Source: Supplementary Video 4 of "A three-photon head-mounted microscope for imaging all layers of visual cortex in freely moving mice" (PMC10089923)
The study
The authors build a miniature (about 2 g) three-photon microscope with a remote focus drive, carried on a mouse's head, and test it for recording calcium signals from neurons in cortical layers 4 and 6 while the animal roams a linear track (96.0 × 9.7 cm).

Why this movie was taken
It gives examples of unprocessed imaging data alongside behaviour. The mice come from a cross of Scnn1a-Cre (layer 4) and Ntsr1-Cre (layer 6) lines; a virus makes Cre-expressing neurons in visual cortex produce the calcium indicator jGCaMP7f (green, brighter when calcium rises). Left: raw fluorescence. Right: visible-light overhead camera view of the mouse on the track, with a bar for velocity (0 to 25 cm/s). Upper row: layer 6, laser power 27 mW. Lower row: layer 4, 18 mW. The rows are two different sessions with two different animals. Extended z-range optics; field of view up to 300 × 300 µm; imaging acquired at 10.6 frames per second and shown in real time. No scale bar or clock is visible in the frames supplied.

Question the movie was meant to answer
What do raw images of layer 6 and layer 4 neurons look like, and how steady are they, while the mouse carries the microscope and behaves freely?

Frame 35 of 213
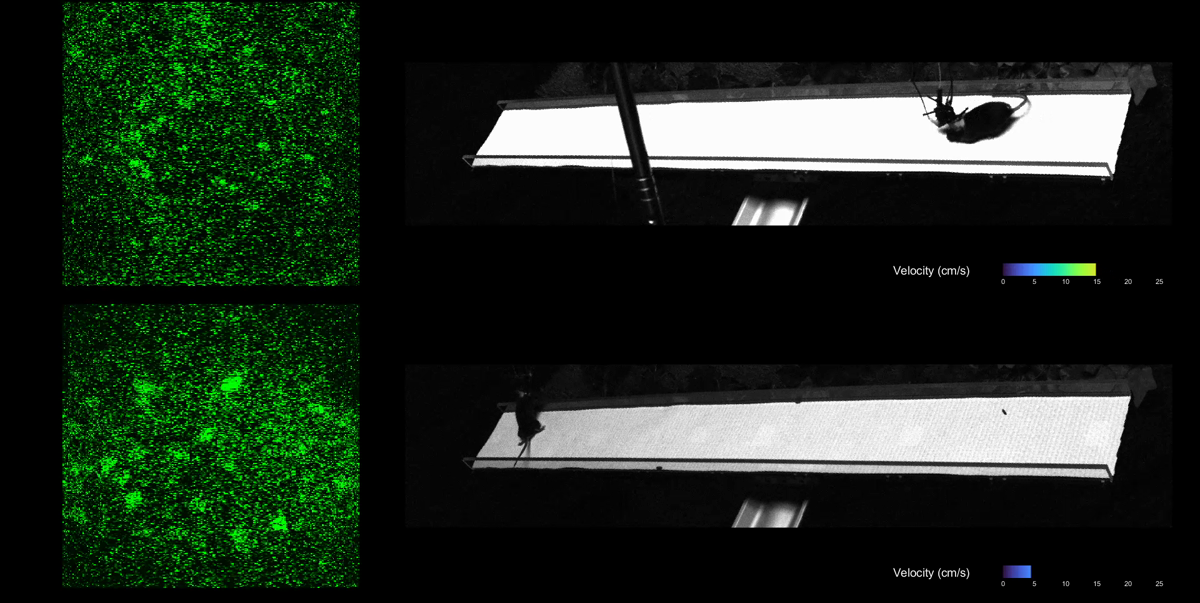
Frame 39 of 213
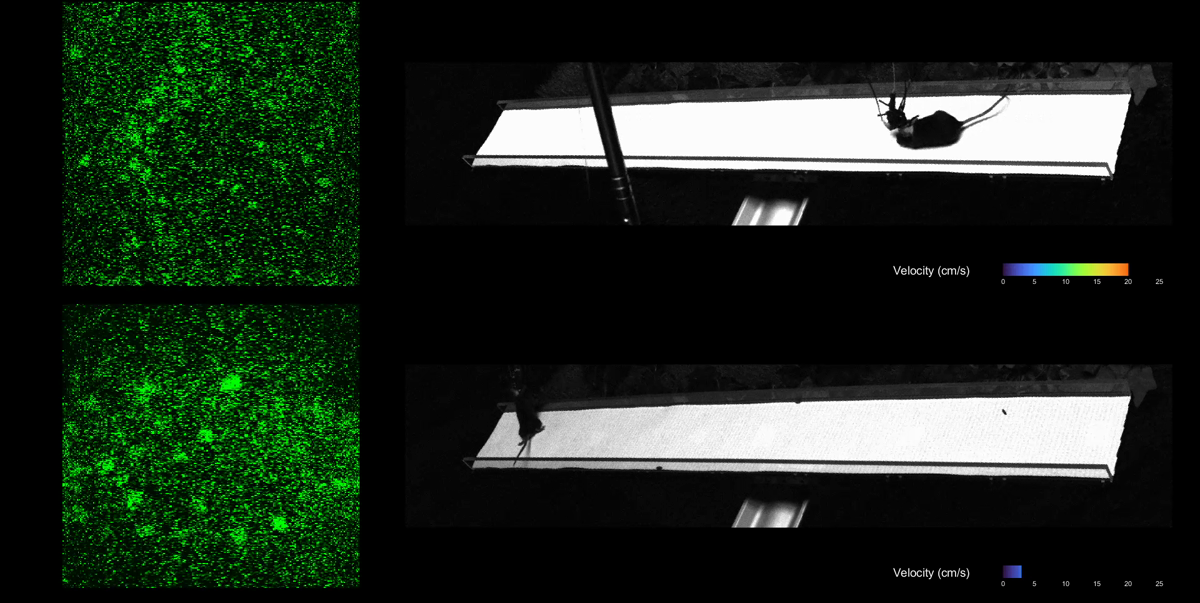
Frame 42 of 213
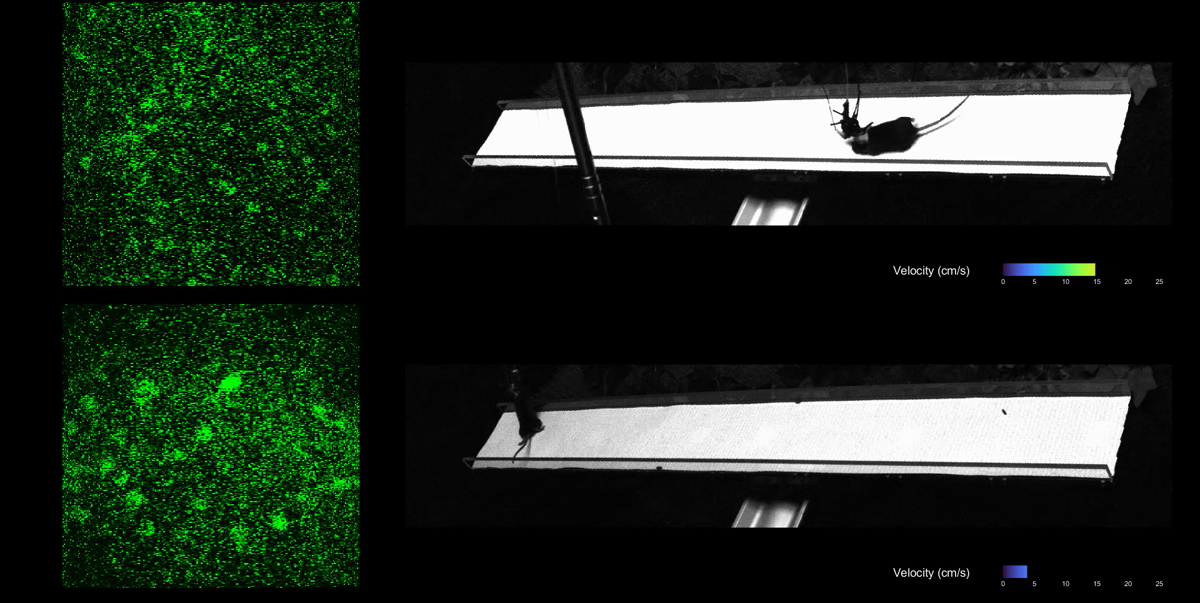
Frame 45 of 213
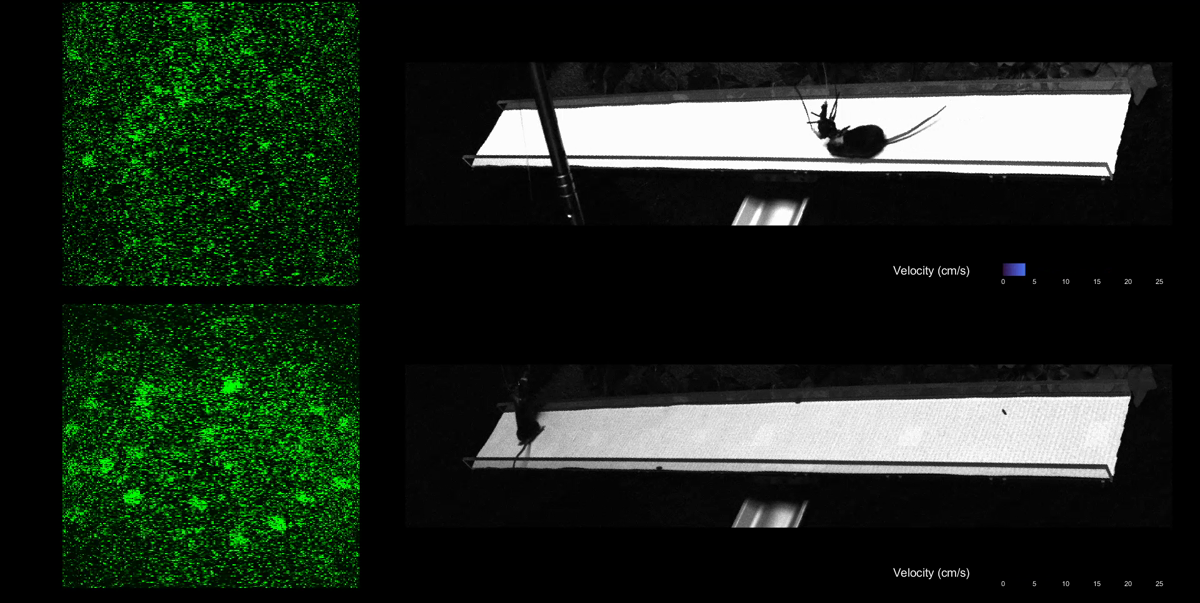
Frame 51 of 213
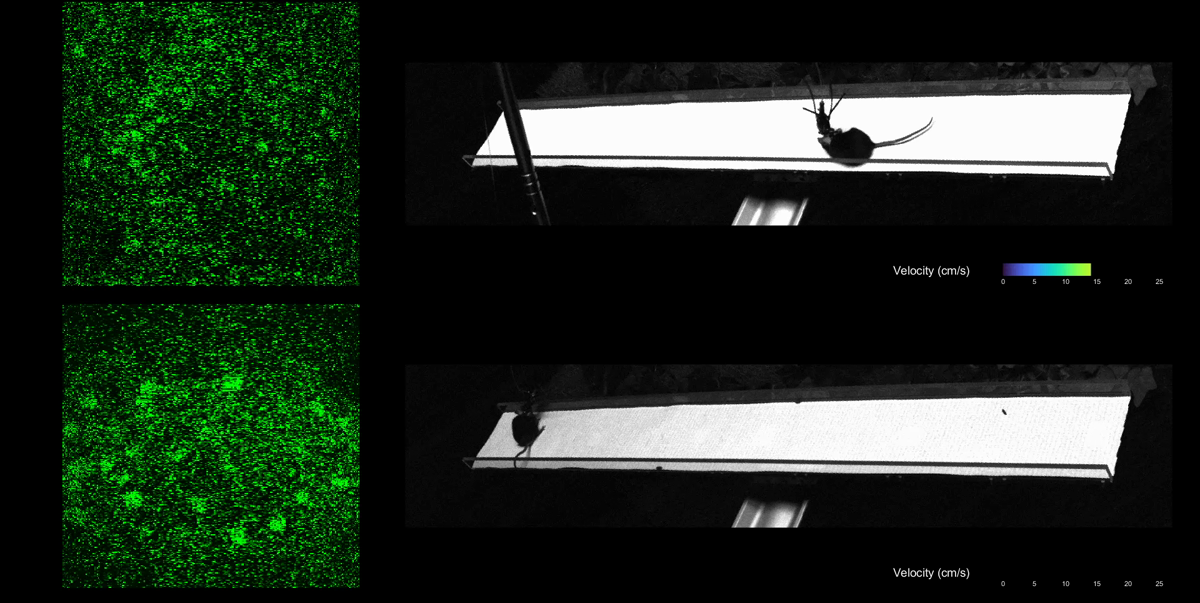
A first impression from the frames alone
Layer 6 neurons dim together, with a delay, around fast movement instead of brightening. The notes record a fall of roughly 15% averaged over cells around both fast advances, best matched to speed about 0.5-1 s later and outlasting the movement: cells are still dim during the stop near frame 51 and after the second advance. Many studies find that locomotion raises activity in visual cortex, so a shared fall in corticothalamic cells would matter. The delay argues against a simple focus jolt at each stride. Reduced firing followed by calcium clearance, a lasting posture-linked focus shift, or greater absorption by blood remain possible. There are only two bouts in one animal.

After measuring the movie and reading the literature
Layer 6 image dims around fast runs
In one mouse, the image of deep visual-cortex cells and of the tissue between them dimmed by about 10-16% around two fast runs, a shared change that this movie cannot assign to quieter neurons or to the optics.

This movie cannot show why the layer 6 image dims: it has no reference label, no focus stack and only two fast runs by one mouse. A test for a cell-specific effect could be run and came out borderline.

What is seen is solid. Around both runs the average cell loses 12-16% of its background-subtracted brightness. In each run about three quarters of cells dim (77 and 81 of 104), and 61 of 104 do so in both. The change lags speed by about a second, outlasts the movement, and lifts over about three seconds of stillness. Slower advances show a smaller dip of 5-8%. The long stop is the brightest stretch, so measuring against it exaggerates the effect; still frames at the start give 14%.

The tissue between cells dims nearly as much, 13% and 10%, and follows the cells (r=0.84). Relative to that tissue, cells lose a further 2-4% in most comparisons, and the remaining link to speed has p of about 0.06 by circular shift, though 0.005 against reversed speed. Quiet cells, picked on frames outside the tested windows, dim too: 26 and 27 of 34. A shared optical change fits this best, and the authors list shifting immersion fluid as a cause of brightness fluctuation. Nobody saw fluid or fibre move here; that cause is inferred.

Several measurements go against a purely optical reading. Cells do not scale together, although layer 4 cells are as uneven without dimming. More active cells dim more. Significant falls outnumber rises (32 to 5, 25 to 3). The darkest pixels do not follow speed. Neuropil here includes processes of the labelled cells, so a true population pause would darken it too. Nor does everything favour movement as the trigger: in layer 4, brightness drifts about 7% with no run to explain it, and that animal never ran fast enough to be a proper control.

Focus is less likely, as cell profiles and image pattern are unchanged. Blood absorption looks too small (PMC12119086). Video 5 shows a 4% cell dip that is not significant and a 5-6% neuropil dip that is.

The nearest opened result is in motor cortex, where layer 6 corticothalamic cells fall during movement (PMC12095750). The source figures that I opened (2, 4, 5; Supplementary 7, 8, 10, 13) never plot brightness against speed. My estimate is optics 50%, reduced firing 35%, focus 10%, blood 5%. I label it an artefact because that is the likeliest cause, not because it is proved. Averaging many runs in the original recordings, with the third-harmonic signal as reference, would decide.

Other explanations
Reduced layer 6 firing with calcium clearance, about 35%. For: sign and delay; more active cells dim more; more significant falls than rises; neuropil contains processes of labelled cells, so it could follow (inference); same sign as motor-cortex corticothalamic cells (PMC12095750). Against: little cell-specific effect after neuropil removal (p about 0.06); 53/68 quiet-cell comparisons dim; recovery slower than indicator decay.
Lasting focus shift, about 10%. For: posture changes; 9-19 um axial resolution could hide a small shift. Against: mean cell profile unchanged; noise-corrected pattern correlation of run vs reference epochs 0.93-0.95, within the 0.88-0.95 range of other pairs. No z-stack, so not excluded.
Blood absorption, about 5%. Against: GFP in V1 changes about +1% at locomotion onset in layer 2/3 and less in layer 5. Layer 6 by three-photon excitation was not tested there.
Bleaching, lateral motion, repeated frames: not the main cause.

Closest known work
Nearest opened: PMC12095750 (passages). Motor-cortex layer 6 corticothalamic cells, including Ntsr1-Cre, mostly fall during wheel pulls, graded with vigour. Same cell class and sign; different area, task and head fixation. What would be new is visual cortex and free running, and that is what this movie cannot establish.
PMC12119086 (opened): calcium-independent GFP changes in V1. Same caution; different size, and opposite sign at locomotion onset in layer 2/3.
PMC10089923 (source, opened): names the brightness fluctuation.
Search listings only, not opened: PMC5896233 (vestibular input to V1 layer 6), PMC5030095 (locomotion, layers 2/3 and 4). No matching report of V1 layer 6 dimming in freely moving mice appeared in 8 searches of open papers.

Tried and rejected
Lateral motion (under 0.6 px for 5-frame means), repeated frames, display saturation (0.2% of pixels), bleaching, visible defocus. Spatial ratio maps of the two runs agree weakly (r=0.33), so no fixed vessel or bubble pattern. Pixel-wise slope fits gave offsets that differ between cells and neuropil, undecided. Per-cell consistency across runs is weak (rho=0.20, p=0.04). Video 3 could not be time-matched (r at most 0.21). My earlier statement that slower advances barely dim was wrong: it used the movie average, not rest, as reference.

